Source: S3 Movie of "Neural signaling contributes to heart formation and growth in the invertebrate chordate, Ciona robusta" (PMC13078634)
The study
The authors examine the cells that build and enlarge the Ciona heart and test what Wnt and neuropeptide (tachykinin) signalling do in it. The paper describes the normal heart as a contractile myocardial tube inside a thin-walled pericardium, with a line of small undifferentiated cells along one side of the tube.

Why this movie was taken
It is the control for a CRISPR-Cas9 test of the tachykinin receptor. The live juvenile is at day 10 after fertilization. It was electroporated with Mesp>Cas9 (Cas9 in the heart lineage) and a guide RNA against GFP instead of the receptor. The picture is a single greyscale panel that looks like transmitted light; no fluorescent marker is visible. There are no labels, clock or scale bar in the frames shown, and frame interval and magnification are not stated. The first and last frames are slightly shifted relative to each other.

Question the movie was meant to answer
What do the heart's structure and movements look like in a day-10 juvenile given the control guide RNA?

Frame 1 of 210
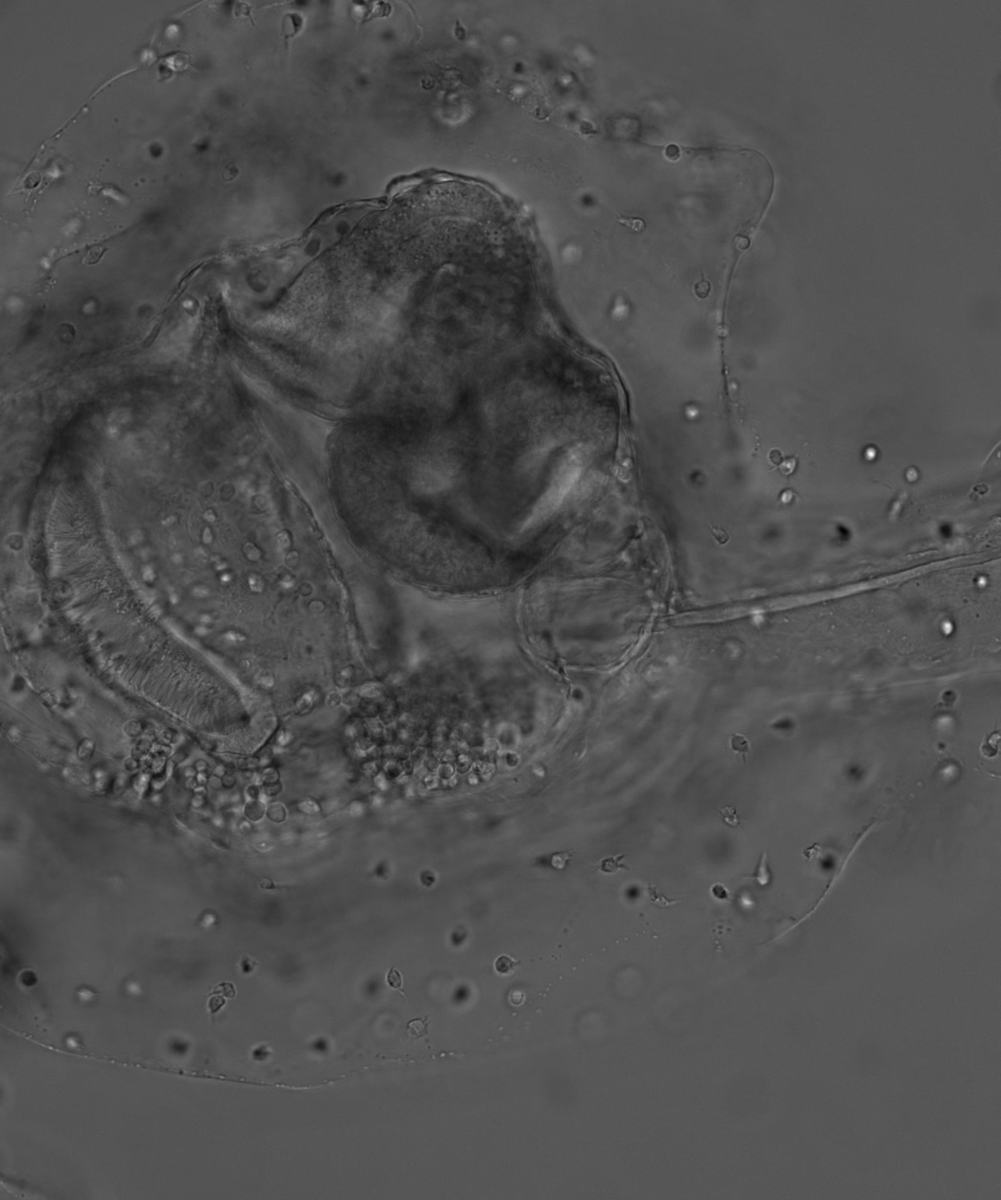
The heart of this juvenile is probably the thin-walled oval chamber tucked between the stomach and the base of the stalk. Its smooth lower, gut-side and stalk-side outline would be the pericardium, while the nearly straight edge facing the stomach and the lines crossing the interior would be wall of the myocardial tube; the sac probably extends beyond that edge, up beside the gut. The opaque, lobed mass beside it is the stomach and gut. The finely striated band on the far side of the pharynx is the endostyle, its mucus-secreting groove. Loose round cells, probably mostly blood cells, crowd the body cavity below the stomach, while scattered cells occupy the surrounding transparent tunic.

In *Ciona*, the myocardium is a single layer of striated myoepithelial cells without an endothelial lining. Peristaltic waves start at either end of the tube and periodically reverse, pushing blood through open sinuses. Undifferentiated cells along one side of the tube are candidates for supplying growth.

Here Cas9 is made in the Mesp lineage, but the guide targets GFP, so the tachykinin receptor gene should be intact. The animal therefore provides the baseline for heart shape and beating when the receptor is disrupted.

The pericardium looks rounded and continuous, and the organs around it look intact. A single frame cannot show whether the tube is contracting, and the line of undifferentiated cells cannot be resolved.

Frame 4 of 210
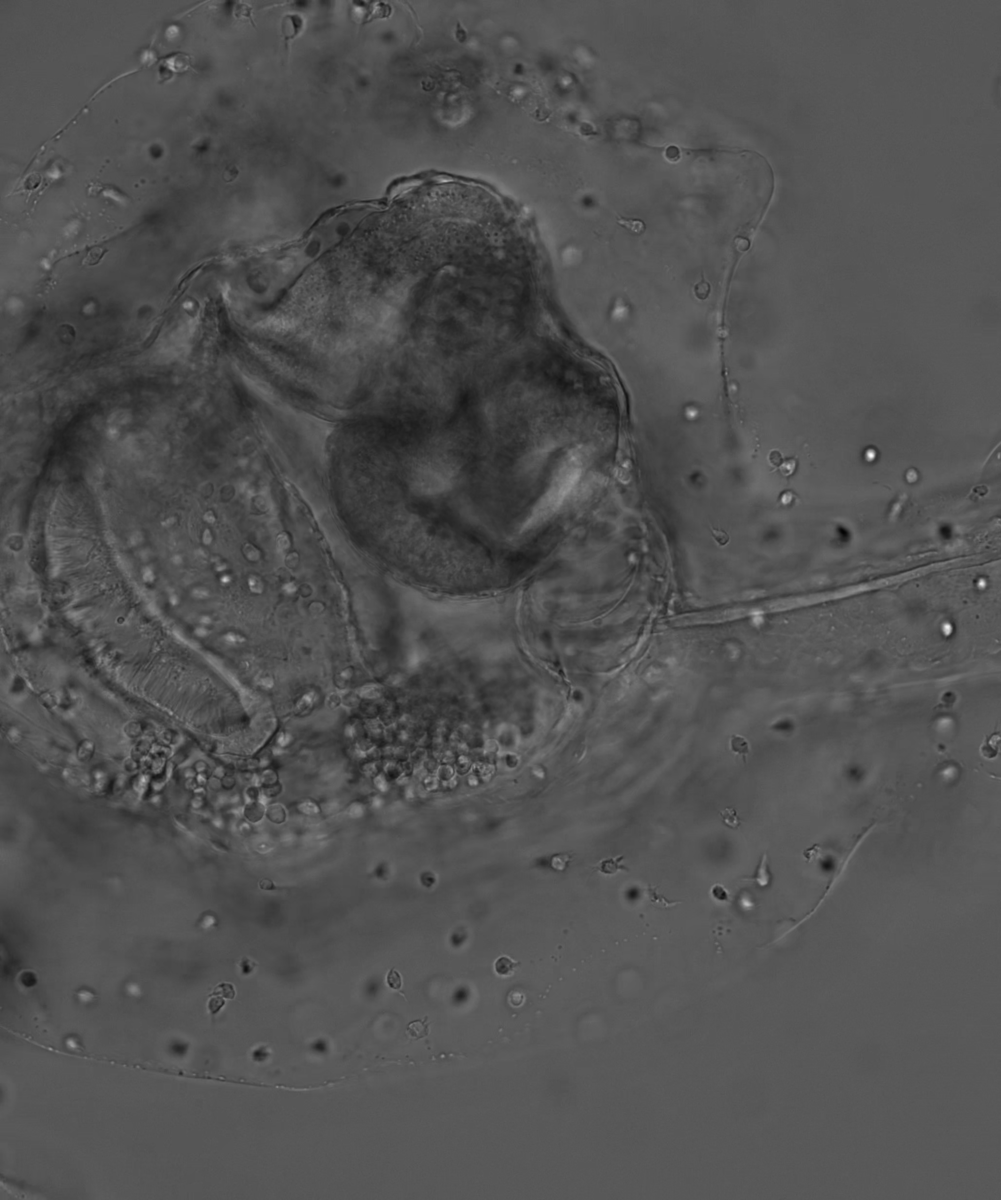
The heart is beating: its myocardial wall changes shape while the surrounding organs stay still. The lines crossing the chamber start out nearly straight, tilt slightly, then give way to a curved edge bowing away from the stomach, with most of the change coming at the end of the interval. The lower and stalk-side pericardium barely moves, so the myocardium is deforming within a stable sac. The stomach, endostyle and clustered body-cavity cells hold their positions, which argues against a whole-body twitch.

The edge facing the stomach is the part replaced by the curved contour, as expected if it is tube wall rather than pericardium.

In *Ciona*, such motion comes from myoepithelial cells shortening in sequence to narrow the lumen. Here, this phase could be contraction or refilling, and neither wave direction nor blood flow can be read from it yet.

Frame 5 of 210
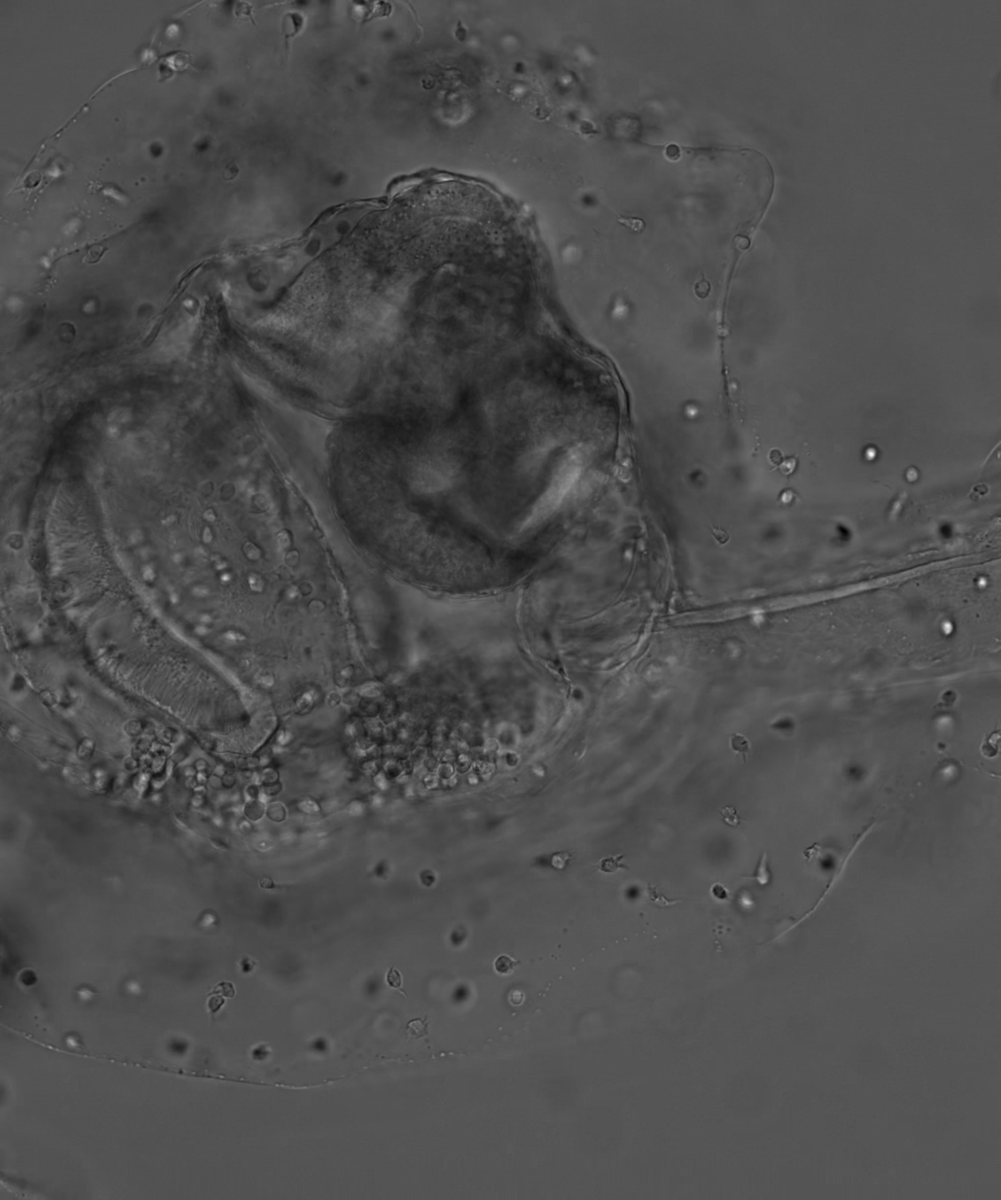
The myocardium is still changing shape, and its wall is now bending more sharply instead of returning to its earlier form. The smooth arc that bowed away from the stomach has broken up: its stalk-side part stands steeper, and an oblique, nearly straight fold now crosses the chamber below it, meeting it at an angle. Part of the tube wall has therefore moved relative to its neighbours, as expected if myoepithelial cells shorten in one stretch before the next. This fits a peristaltic wave but does not prove one, because a twisting tube seen in one focal plane could look similar.

The pericardium's stomach-side and lower outlines keep their positions, supporting the earlier reading that the tube moves inside a stable sac. The cells between endostyle and stomach have hardly moved, so this short step shows no bulk blood flow there. Wave direction and contraction versus refilling remain unresolved.

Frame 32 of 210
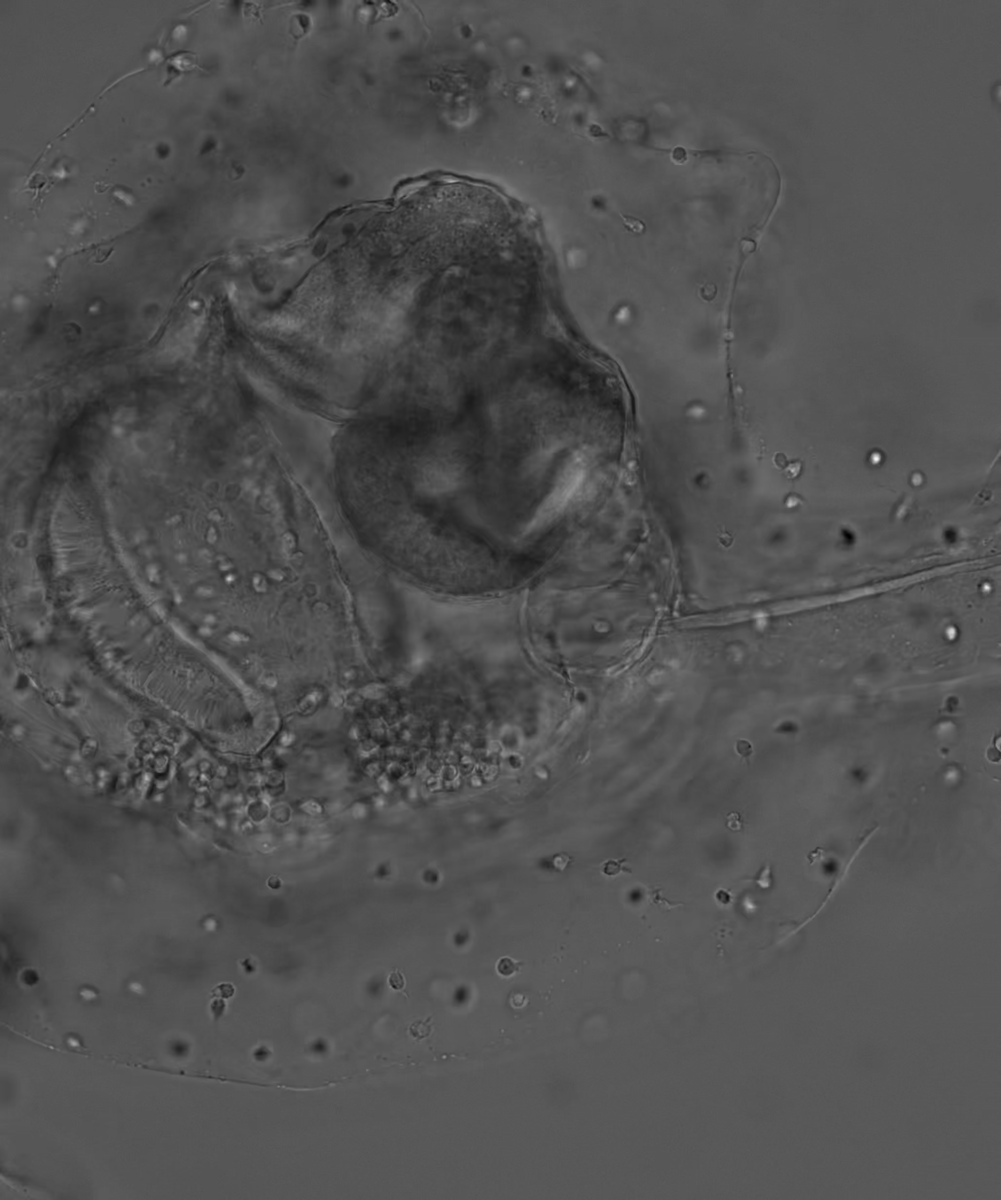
The heart beats rhythmically: about six contractions follow one another, one every four to five frames. In each, the rounded tube with its nearly straight edge toward the stomach becomes pleated, the edge gives way to an arc bowing deep into the chamber, and the straight edge then returns. The interval ends in that rounder phase, so the myocardium is cycling through reversible shapes and not remodelling. The half of the chamber away from the stomach tends to change shape about one frame before the stomach end, which suggests a peristaltic wave running toward the stomach. With so few frames per beat, skipped beats could mimic this order.

A small round cell becomes distinct inside the chamber late in the interval. It could be a blood cell in the lumen or a loose cell in the pericardial space; one focal plane cannot separate these.

Between endostyle and stomach, one loose cell drifts steadily down to the cluster below while most neighbours stay put. This suggests slow, uneven blood movement through a pharyngeal vessel or adjoining sinus, though the heart's part in driving it is not shown. The pericardium and gut keep their shapes.

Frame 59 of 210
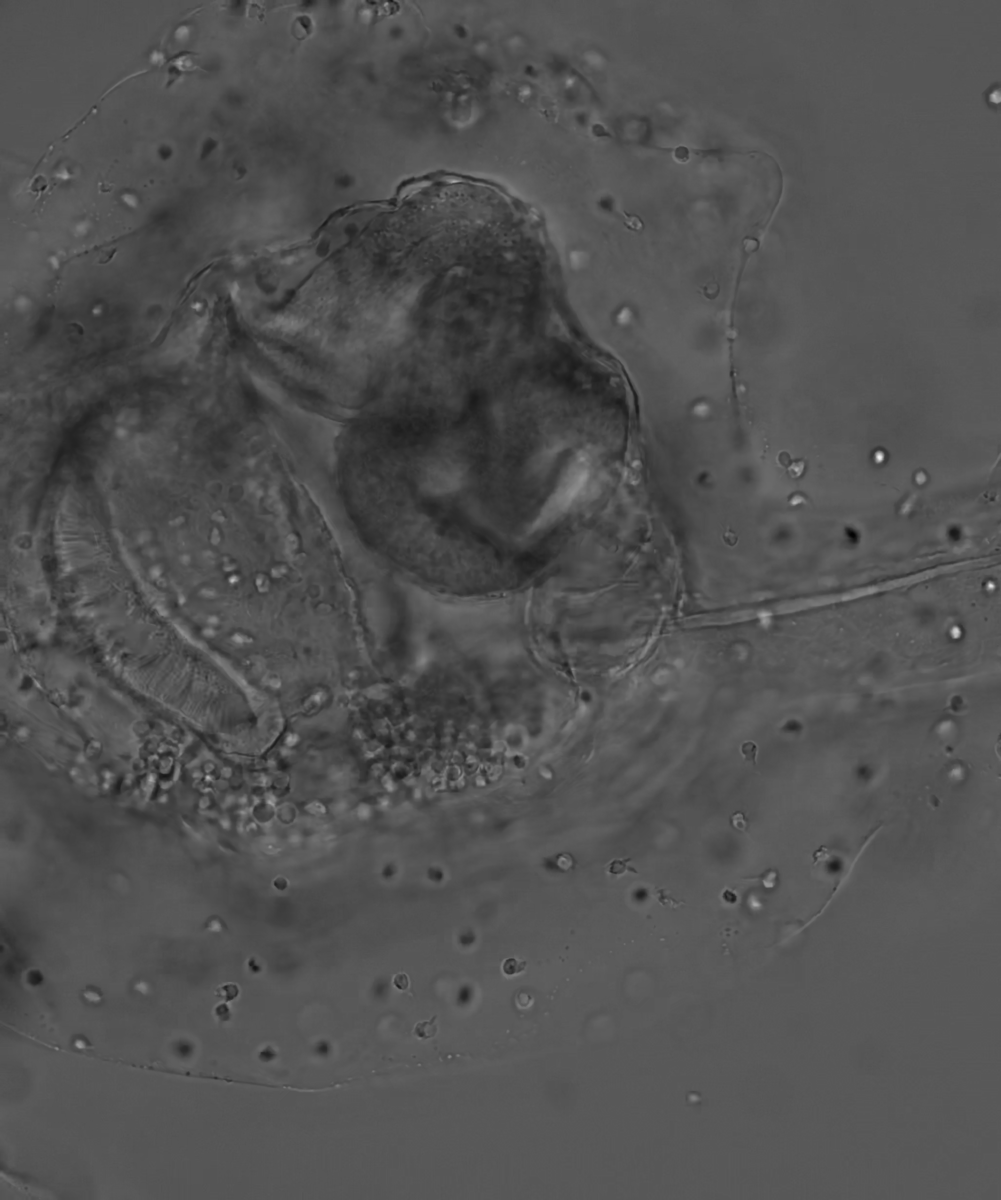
The heart keeps its rhythm, with another six or so beats at about one every four and a half frames. After each contraction the wall returns to the rounder, straight-edged shape, which supports reversible contraction rather than remodelling. The inner wall separates from the smooth outer sac in the folded phases and lies against it again between them. The gap probably opens as the myocardium narrows inside its pericardium, although twisting through the focal plane could look similar.

The half of the chamber away from the stomach still changes shape before the stomach end, so the wave probably continues to run toward the stomach.

One or two small round bodies on the stomach side of the chamber come into view, shift and vanish with the beat. They are probably moved in and out of focus, either attached to the wall or carried in fluid.

Loose cells between endostyle and stomach largely keep their spacing, so no bulk flow is evident there. The slight shared shift of organs and tunic cells is drift, not migration.

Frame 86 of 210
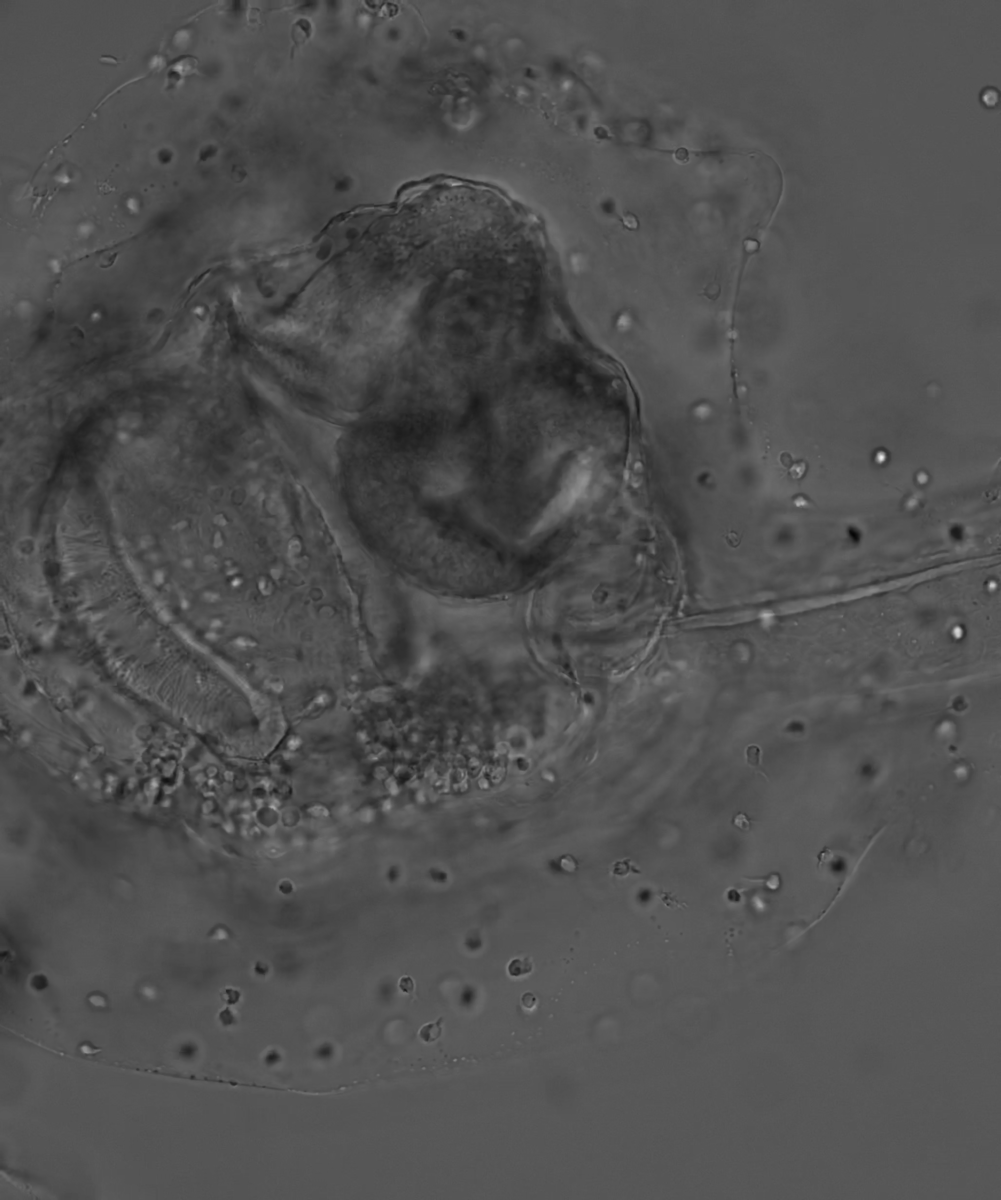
The heart pauses briefly, then resumes beating. Just after the interval begins, the myocardium comes to rest with a nearly straight edge toward the stomach and hardly changes for about four frames, so the gap between contractions is about ten frames where four or five is usual. The rounded, straight-edged form is therefore the relaxed tube. Small bodies near that edge lie still during the rest, so whatever carries them depends on the beat.

Pleats then reappear first in the middle of the chamber and at its lower rim, followed by the deep arc and then by change at the stomach end. The first beat after the pause thus runs the same way as before, probably toward the stomach. About five beats follow, roughly one every five frames, inside an almost unchanged pericardium.

A small, dark-edged body shows in the stomach-side part of the chamber during the contracted phase of several of these beats, including the last. Its repeated return to much the same place fits a cell moved into focus by the wall better than one carried straight through the lumen.

Loose cells between endostyle and stomach keep their arrangement, so the heartbeat produces no evident net flow there. They may be attached or lie in a sheltered space.

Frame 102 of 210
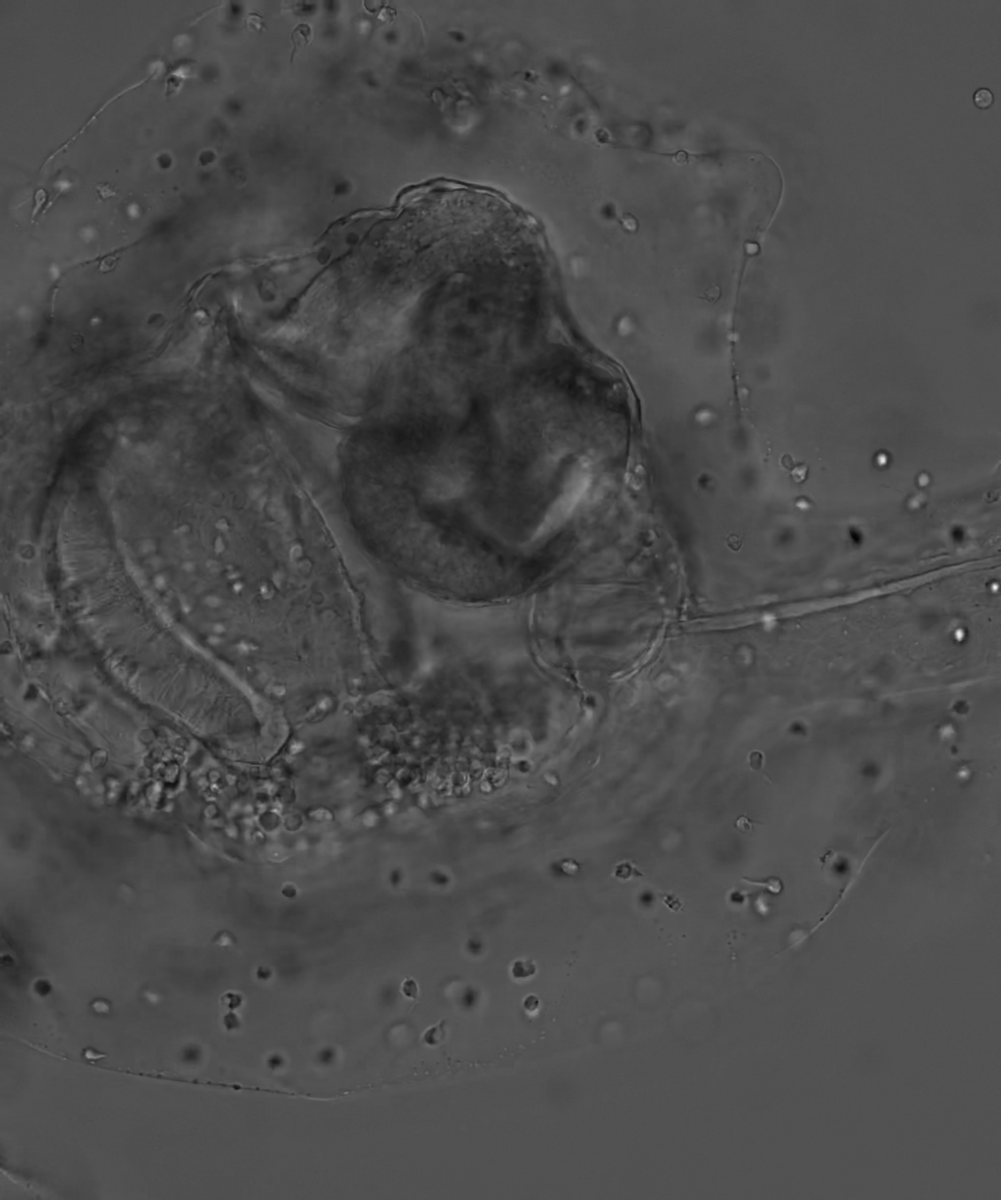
The heart pauses a second time and starts again. Soon after the interval begins, the relaxed tube holds a straight edge toward the stomach for about four frames, with only slight movement. Pleats then form in the middle of the chamber and at its lower rim while the stomach end is still little changed, and the deep arc follows one frame later. Contraction therefore restarts away from the stomach and probably still travels toward it. Two beats follow before the wall returns to its rounded form. Such missed beats in an otherwise steady rhythm could come from a pacemaker that fails to fire or from a wave that fails to start; the movie does not show which. The lower pericardium holds its outline throughout.

During the pause, small bodies near the stomach-side edge stay in place; one is seen again when the heart contracts. They could be blood cells in the lumen or cells in the pericardial space.

The scattered bodies between endostyle and stomach again keep their arrangement. This region beside the endostyle probably includes pharynx wall, so their stillness is a weak guide to circulation.

